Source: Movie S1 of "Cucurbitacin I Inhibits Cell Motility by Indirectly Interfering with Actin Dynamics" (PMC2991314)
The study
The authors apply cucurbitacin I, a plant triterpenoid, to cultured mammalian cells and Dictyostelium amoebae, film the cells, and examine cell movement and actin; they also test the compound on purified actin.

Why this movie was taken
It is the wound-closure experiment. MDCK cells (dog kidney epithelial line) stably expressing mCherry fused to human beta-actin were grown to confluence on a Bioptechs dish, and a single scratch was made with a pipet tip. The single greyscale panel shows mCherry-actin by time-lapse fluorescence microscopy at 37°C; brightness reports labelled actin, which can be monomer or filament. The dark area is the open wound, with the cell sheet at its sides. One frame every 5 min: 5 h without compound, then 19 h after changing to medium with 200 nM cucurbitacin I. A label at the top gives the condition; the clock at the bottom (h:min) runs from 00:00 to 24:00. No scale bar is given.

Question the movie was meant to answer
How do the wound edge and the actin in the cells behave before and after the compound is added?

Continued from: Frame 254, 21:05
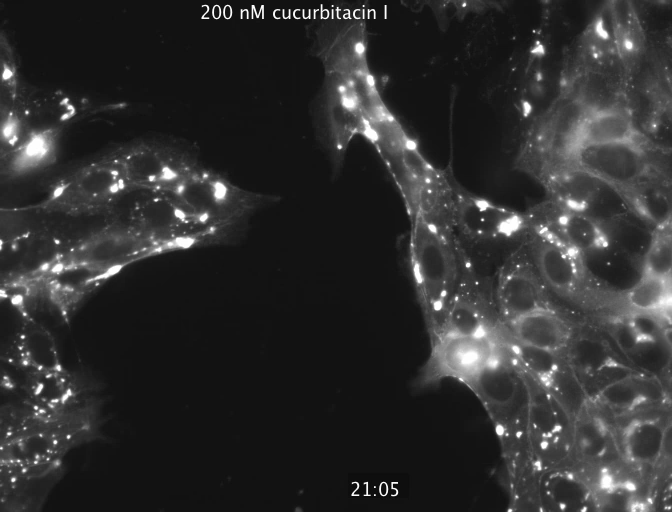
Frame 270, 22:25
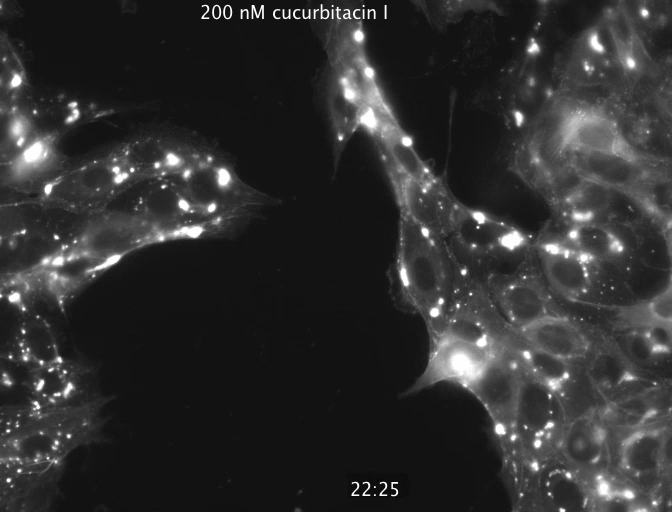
After more than 17 h in cucurbitacin I, the sheet can still advance locally. Midway down the right margin, cells just above the glowing one shift their nuclei and clumps slightly into the wound, and a ragged fringe widens ahead of them late in the interval. Some monomer is probably still feeding lamellipodial actin. The glowing cell draws its oblique protrusion into a longer, thinner point while its clumps gather into one compact mass, consistent with an anchored corner under tension.

Deeper in the sheet, the dark area now looks like the thin, spread cell suspected earlier: it contains scattered actin spots, has a smooth curved border and seems to surround a clump-ringed nucleus. It expands as the bright neighbour withdraws its fibre-bearing extension, probably because that cell loses hold as this one spreads.

The upper right strand narrows as its wound-facing fringe retracts to a sharper spike, and the thin process behind it stops advancing. The left lobe also loses lower fringe without moving its tip, although cells below extend thin ruffles.

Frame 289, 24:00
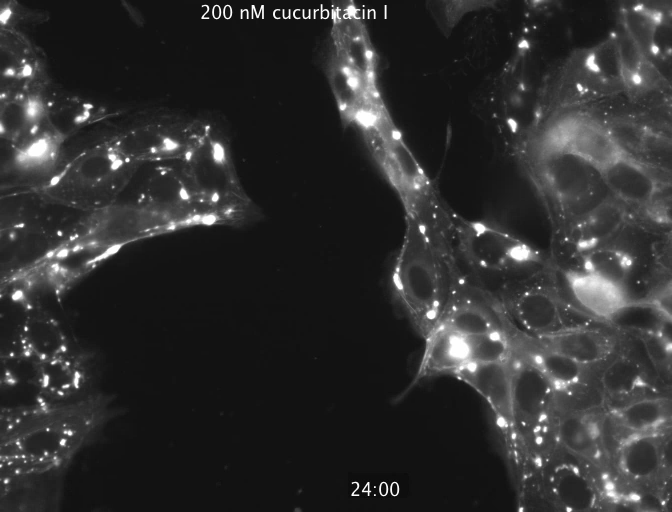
After 19 h in cucurbitacin I the wound remains open, yet the cells still change shape strongly. Deep in the right sheet, a flat cell with a row of clumps above its nucleus starts to contract by about 23:10 and becomes a bright, compact oval by 23:45. Its nucleus and most clumps vanish into the diffuse glow, probably because the cell thickens. Mitotic rounding would fit the speed, but no division appears, and contraction before extrusion or death is equally possible.

The glowing margin cell does the reverse: its haze fades, and a nucleus and separate clumps emerge, suggesting it is flattening. This further weakens the extrusion idea. Its oblique point thins into a curved tail, probably a retraction fibre, while the edge above loses its ragged lower fringe.

The upper right strand absorbs its wound-facing spike, and the thin process in the bare patch lets go and shortens from about 23:00, its tip condensing into a bright bead as the left lobe's thread did. The left lobe's tip blunts and retreats, so the two nearest projections move apart again. Contractility and clumped actin thus outlast effective advance, though the cause of clumping remains unresolved.

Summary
MDCK cells close a wound as a joined sheet: lamellipodial actin assembly pushes the front, while adhesion and contractility bring bodies and followers along. Both margins were torn and partly heaped at 00:00. Cells carried ruffled fringes by 01:20–01:25, and the sheet advanced until about 05:00, with contacts largely intact.

After cucurbitacin I, the lower margins stood still and the left lobe lost its broad fringe by 05:15. Actin spots became distinct only from about 06:30–06:55 and were large clumps by 10:15, which persisted to 24:00 and travelled with their cells. Fine filament-like lines, contacts and local lamellipodia remained, so a working actin pool survived.

The sheet then pulled itself out of shape. The two left groups drew apart by 08:25. The upper right cells crept forward but were drawn into a narrow strand as space opened behind them. The left lobe became a point whose tip stopped gaining after about 16:40 and clearly retreated after 22:25. These projections came within about a fifth of their 05:00 separation by 18:45, then the distance doubled by 24:00; the wound below them widened after 14:50 and stayed open.

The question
Before the compound, both edges advance with thin, ruffled fringes and actin-lined contacts (01:25–04:50). Afterwards, coordinated closure fails quickly, and actin later gathers into bright clumps (compare 04:50, 05:15, 07:50, 13:55 and 24:00). Motility is not abolished: the upper right edge gains ground from 07:50 to 18:45, and a fresh fringe forms at 18:00–18:25.

The movie clearly describes both behaviours but only partly shows that the compound causes the change. It has one field, no parallel untreated 24-h sheet, a medium change and drifting focus. It also cannot show whether clumps are filamentous, whether monomer is depleted, or whether the compound acts on actin directly.

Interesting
1. The stall comes within about 15 min, but clumps appear about 1.5–2 h after addition. Visible clumps therefore do not seem to start the arrest; altered signalling or aggregates too small to see could. The order is fairly certain, its cause is not. An isolated MDCK cell in a companion movie forms spots within 30–45 min, so timing may depend on cell state or access. In melanoma cells the related cucurbitacin B causes actin clustering within 30 min that depends on Gα13 and RhoA (PMC3972149). Test with a mock medium change, dose series, washout and early RhoA, myosin and cofilin measurements.

2. Cells with stable clumps still build lamellipodia, even 13 h into treatment, and one narrow tongue grows into the bare patch from about 18:00 to 20:45. Clumped and usable actin may be separate pools. Coexistence is clear; slow exchange is a guess. Test with FRAP or photoactivation of both structures, phalloidin and monomer staining, and untagged cells to exclude a probe artefact.

3. Margins straighten, pull back and thin into strands, while a trailing thread starts to slip by 14:35 and then shortens at a steady rate until about 15:40. Contractility may outlast balanced protrusion, and weak adhesion or slow membrane recovery may delay the thread. I am confident of the shapes, moderately of contraction. Test with laser cuts, traction microscopy and blebbistatin, with adhesion and membrane markers.

